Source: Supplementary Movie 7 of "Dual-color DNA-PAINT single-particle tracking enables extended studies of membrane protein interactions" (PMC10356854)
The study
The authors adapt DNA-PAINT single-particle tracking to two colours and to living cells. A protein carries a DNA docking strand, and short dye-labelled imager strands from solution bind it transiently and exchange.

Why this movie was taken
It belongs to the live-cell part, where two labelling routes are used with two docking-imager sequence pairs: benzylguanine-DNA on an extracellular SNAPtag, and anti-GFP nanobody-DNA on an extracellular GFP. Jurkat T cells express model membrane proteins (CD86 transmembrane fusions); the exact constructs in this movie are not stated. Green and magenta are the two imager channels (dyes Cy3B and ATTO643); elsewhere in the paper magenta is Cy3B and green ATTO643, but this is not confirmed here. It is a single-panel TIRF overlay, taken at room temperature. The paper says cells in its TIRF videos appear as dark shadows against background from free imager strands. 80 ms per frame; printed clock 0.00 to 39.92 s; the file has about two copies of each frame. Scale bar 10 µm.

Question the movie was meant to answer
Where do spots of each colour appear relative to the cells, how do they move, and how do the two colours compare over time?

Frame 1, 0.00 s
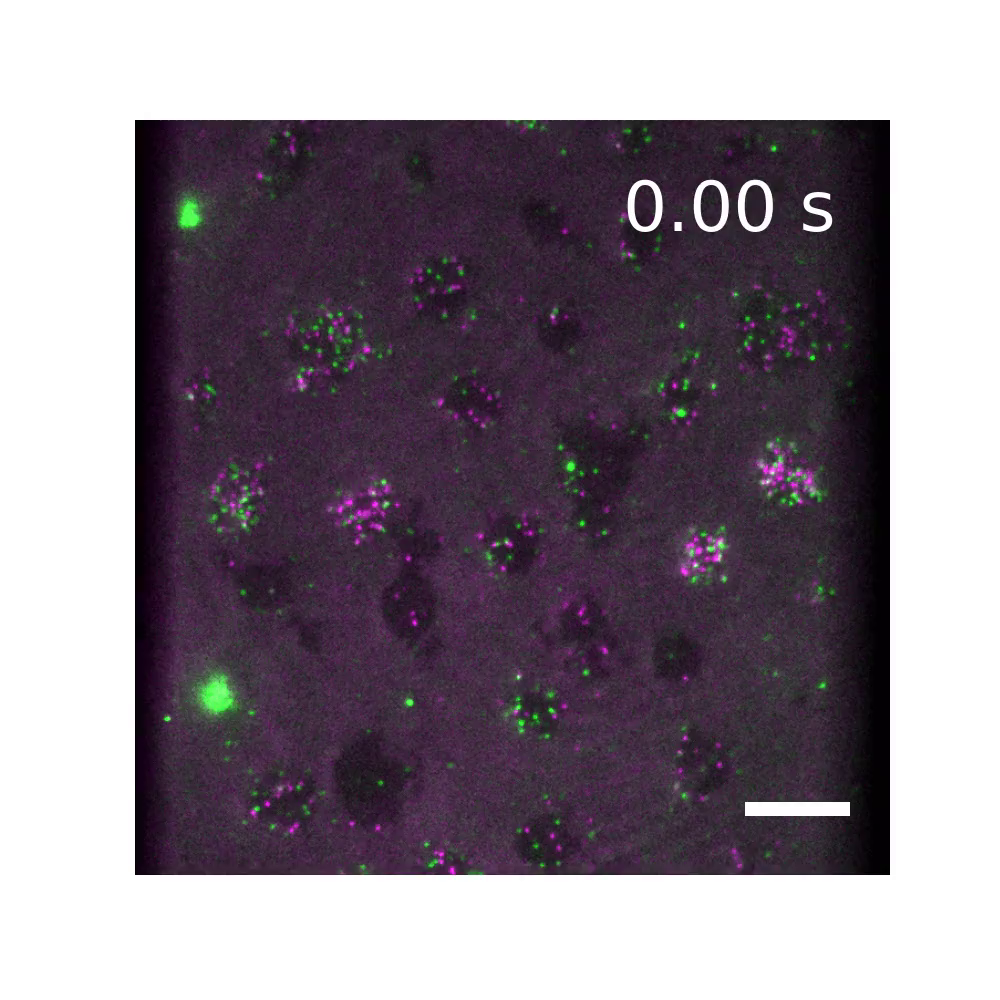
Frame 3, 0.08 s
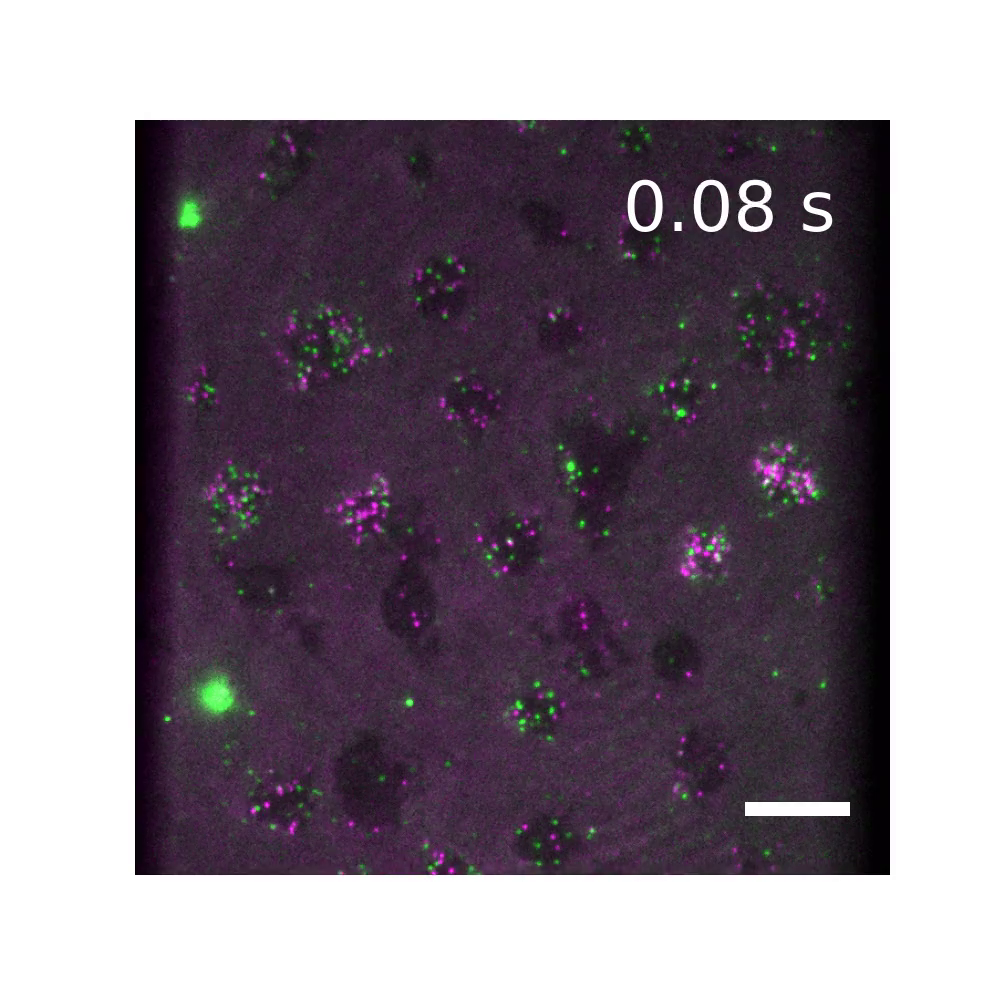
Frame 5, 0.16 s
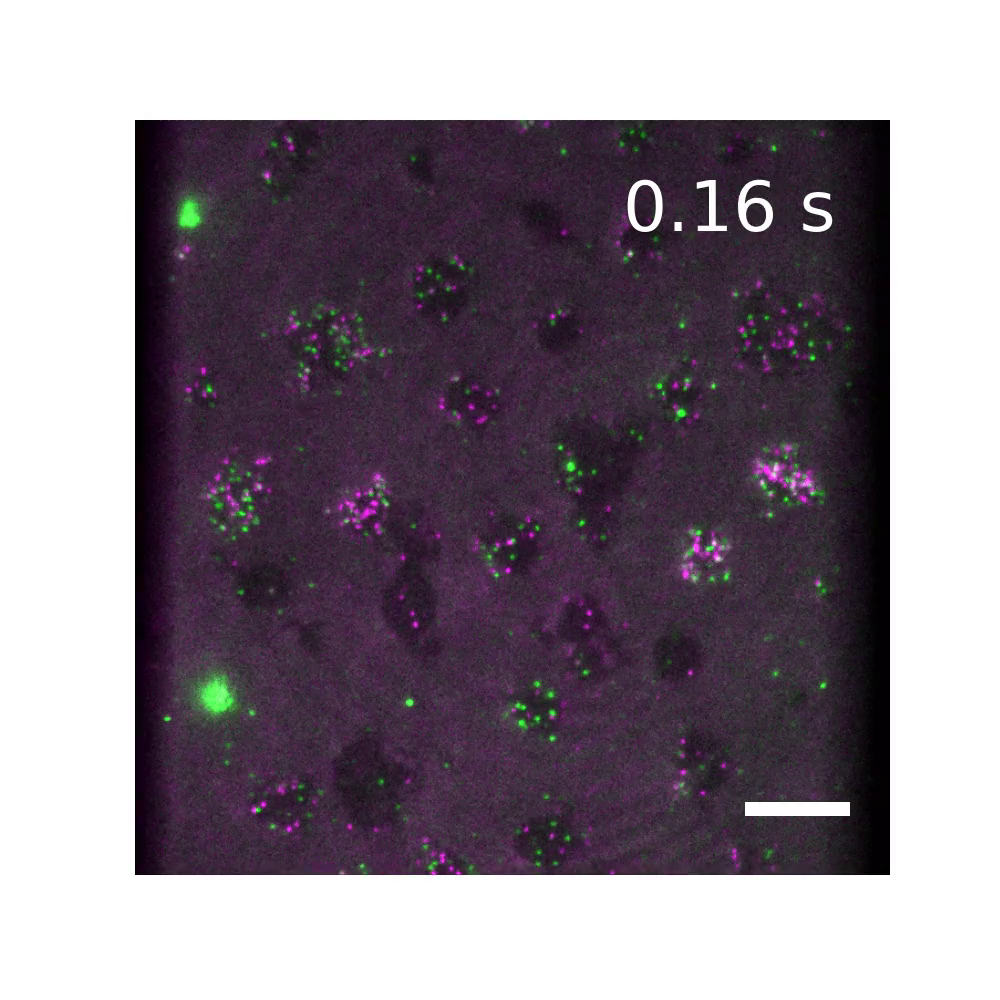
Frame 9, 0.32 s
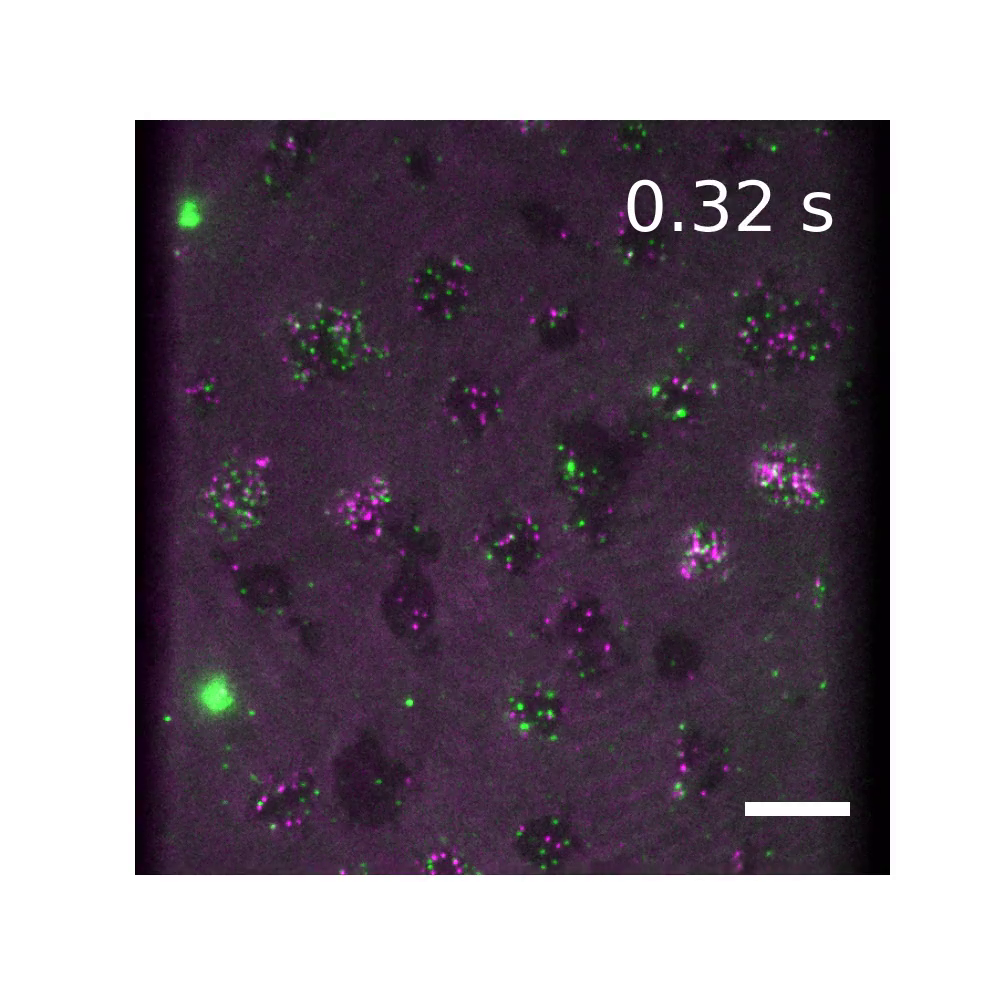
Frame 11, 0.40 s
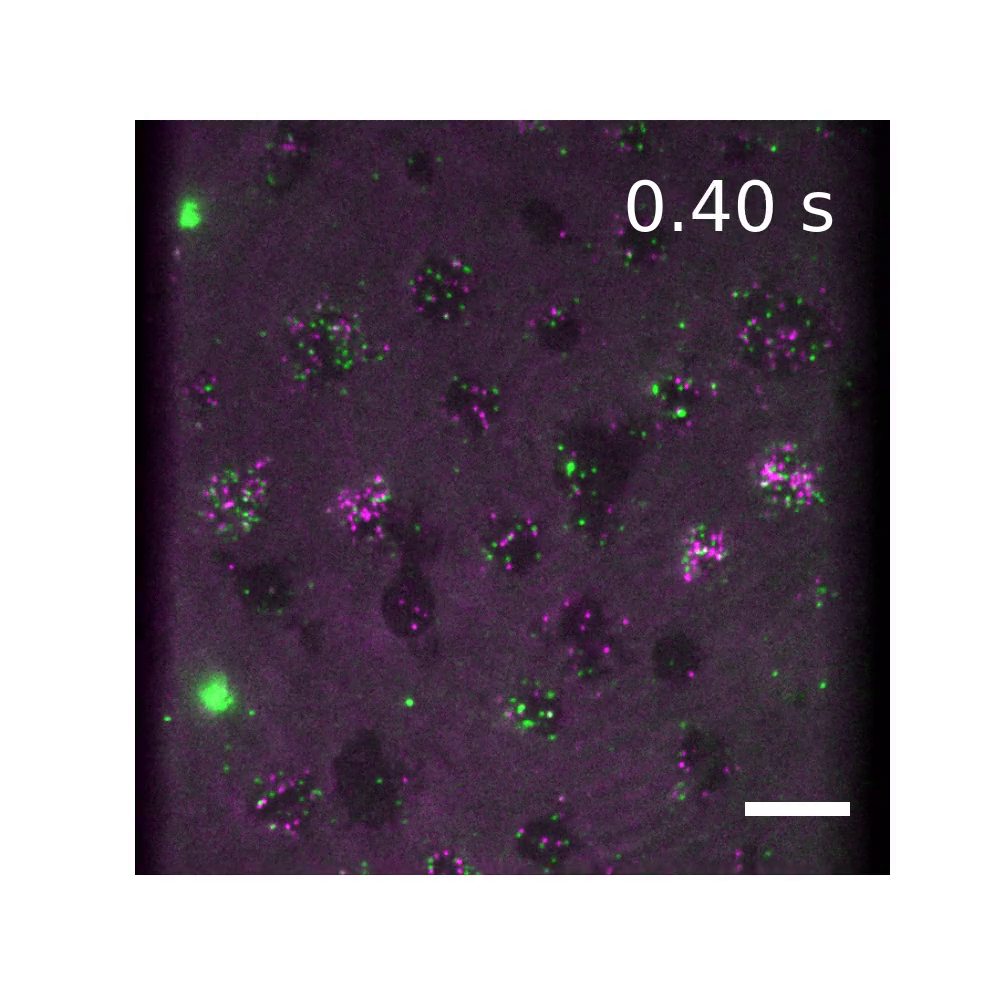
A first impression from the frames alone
Two-channel overlap and brief joint movement exceed displaced controls. Frames, as measured in the summary: about 8% of green-channel spots lie within 0.25 µm of a magenta-channel spot, against 3–4% when one channel is displaced. Six joint runs last 0.6–1.0 s, against none or one in controls. Established knowledge: CD86 is generally regarded as monomeric, but the constructs here are not stated. Inference: occasional pairing is possible, but shared ruffles or small membrane regions and channel bleed would also raise overlap. The observable length of a pair is limited by whichever imager leaves first, so long pairs would be missed.

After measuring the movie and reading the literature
Video compression can mimic much two-colour overlap
Green and magenta spots in this one movie coincide more often than chance, but compressing deliberately mismatched colour channels into a video recreates roughly a third to three fifths of that excess, so the overlap is not evidence that the membrane proteins pair up, although its full cause cannot be settled without raw images.

Two tests would settle this and cannot be run here: the raw channels of this movie, and cells carrying one label only. What follows concerns one movie.

Seen: green and magenta spots coincide more than a density-preserving control predicts. Of green spots 10.4% lie within 0.25 µm of a magenta spot, against 4.4% after a small displacement; the excess is 6.0 points (5.7-6.3). By the paper's own rule there are 53-55 joint runs against 3-9 in displaced controls. The rate is higher in crowded cells, but only 14 of 53 runs are in the three measured.

Two molecules need not be involved. The typical green spot, not just a rare one, carries a faint magenta copy, and the reverse, as expected when video stores colour more coarsely than brightness. I joined green frames to magenta frames 8-16 s away, so the cells stay but real pairs are lost. Uncoded, overlap is 5.2-5.4% with 12 runs. Coded as H.264 with about the same leak, it rises to 8.3-8.9% in three of three surrogates. Coding thus adds about half to three fifths of the excess, and persistent structure about another point. The one full-length matched surrogate made 49 runs, 28 of them mobile; the real movie has 53 and 30.

Several results speak against compression as the whole answer. Fully synthetic spots reached only 6.4-7.3% overlap and made one to three runs in 120 frames, no more than uncoded data would, where the real rate predicts about 13. Reproduction of the runs therefore rests on a single surrogate that was re-encoded from already compressed images. Bright spots keep about two points beyond the surrogates.

Movie 4 shows the dyes in separate grey panels. At zero offset none of three conditions shows an excess, while adding 6% artificial pairs would give 8.7-9.8%. But panel registration is unknown, and two of three conditions have a peak about 0.5 µm away, one fading over seconds, so this evidence is only moderate.

Untested: how much optical bleed, shared membrane regions or rare pairs contribute. Pairing is unlikely on the authors' estimate that in their initial cells about one dimer in 2000 would show both colours, though use of those cells in Movie 7 is inferred. CD86 is a monomer standard. The paper does not measure overlap in this movie, and its analyses use raw localisations. The excess is real in the file; the pairing reading is not supported.

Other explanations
Chance crowding: sets the 4.4% baseline; does not make the zero-centred simultaneous peak. Excluded as sole cause.
Persistent two-colour structures: overlap stays 5.4-6.2% at 50-150 frames lag vs 4.4-4.5%. Contributes 1-2 points; 0.8 as a minor part.
Optical bleed or imager cross-binding: reported in vitro wrong-imager density 0.0006-0.0013 vs 0.11 per µm2; low wrong-colour track density on cells in Fig. 2j. Not testable without single-label movies; 0.3 for some contribution.
Shared small membrane regions or ruffles: not separable from the residual; 0.2.
Real pairing: could make the bright residual. For: brief simultaneous excess beyond the surrogates, and failure of synthetic coding to make the runs. Against: no zero-offset excess in Movie 4, within its registration limits; authors' estimate that in the initially used cell lines at most 1/1000 proteins were labelled, so about 1 in 2000 dimers would show both colours, though whether Movie 7 used those lines is inferred; full-length CD86 is monomeric, but these fusions also carry FKBP. 0.1.

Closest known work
Nearest: PMC4643199 (passages opened): SNAP/Halo two-colour single-molecule colocalisation with CD86 as monomer and CD28 as dimer standard, warning that chance colocalisation is hard to tell from transient pairing. Differs: fixed cells, known controls. Nothing biological is left as new here; what is added is a compression test of one published movie.
PMC10356854 (source, opened): same system and co-diffusion rule; does not analyse Movie 7.
PMC4642553 (passages opened): CD86-mEos2 counted as monomeric in HeLa cells; not a CD86tm-FKBP fusion.
PMC9584609 (abstract only): oligomeric state from dual-colour colocalisation.
One search for colour-compression artefacts in colocalisation found no direct match; reduced-resolution colour coding is established knowledge.

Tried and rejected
Time shifts alone as control (remove pairs but also codec mixing). Brightness correlation of paired spots: 0.11, not decisive. Step correlation as proof of joint motion: a surrogate gives 0.48, and displaced controls range from about 0 to 0.43. Confinement to crowded cells: excess also elsewhere. The coded surrogate in a check did not finish; redone in checks. The veryfast crf20 surrogate over-leaked (6.0; 10.9%, 72 runs) and is not used as a match.
Movie 4 results against my reading: at an offset of about 0.5 µm, PLL-PEG-RGD has 7.7%, falling to 6.6% at 40 frames; ICAM has 5.1%, falling to 2.6% at 20 and 2.1% at 40 frames. These could be misregistered co-moving spots, slow structures, or the best of 25 scanned offsets. DSPE-PEG-RGD shows none (2.8-3.3%).

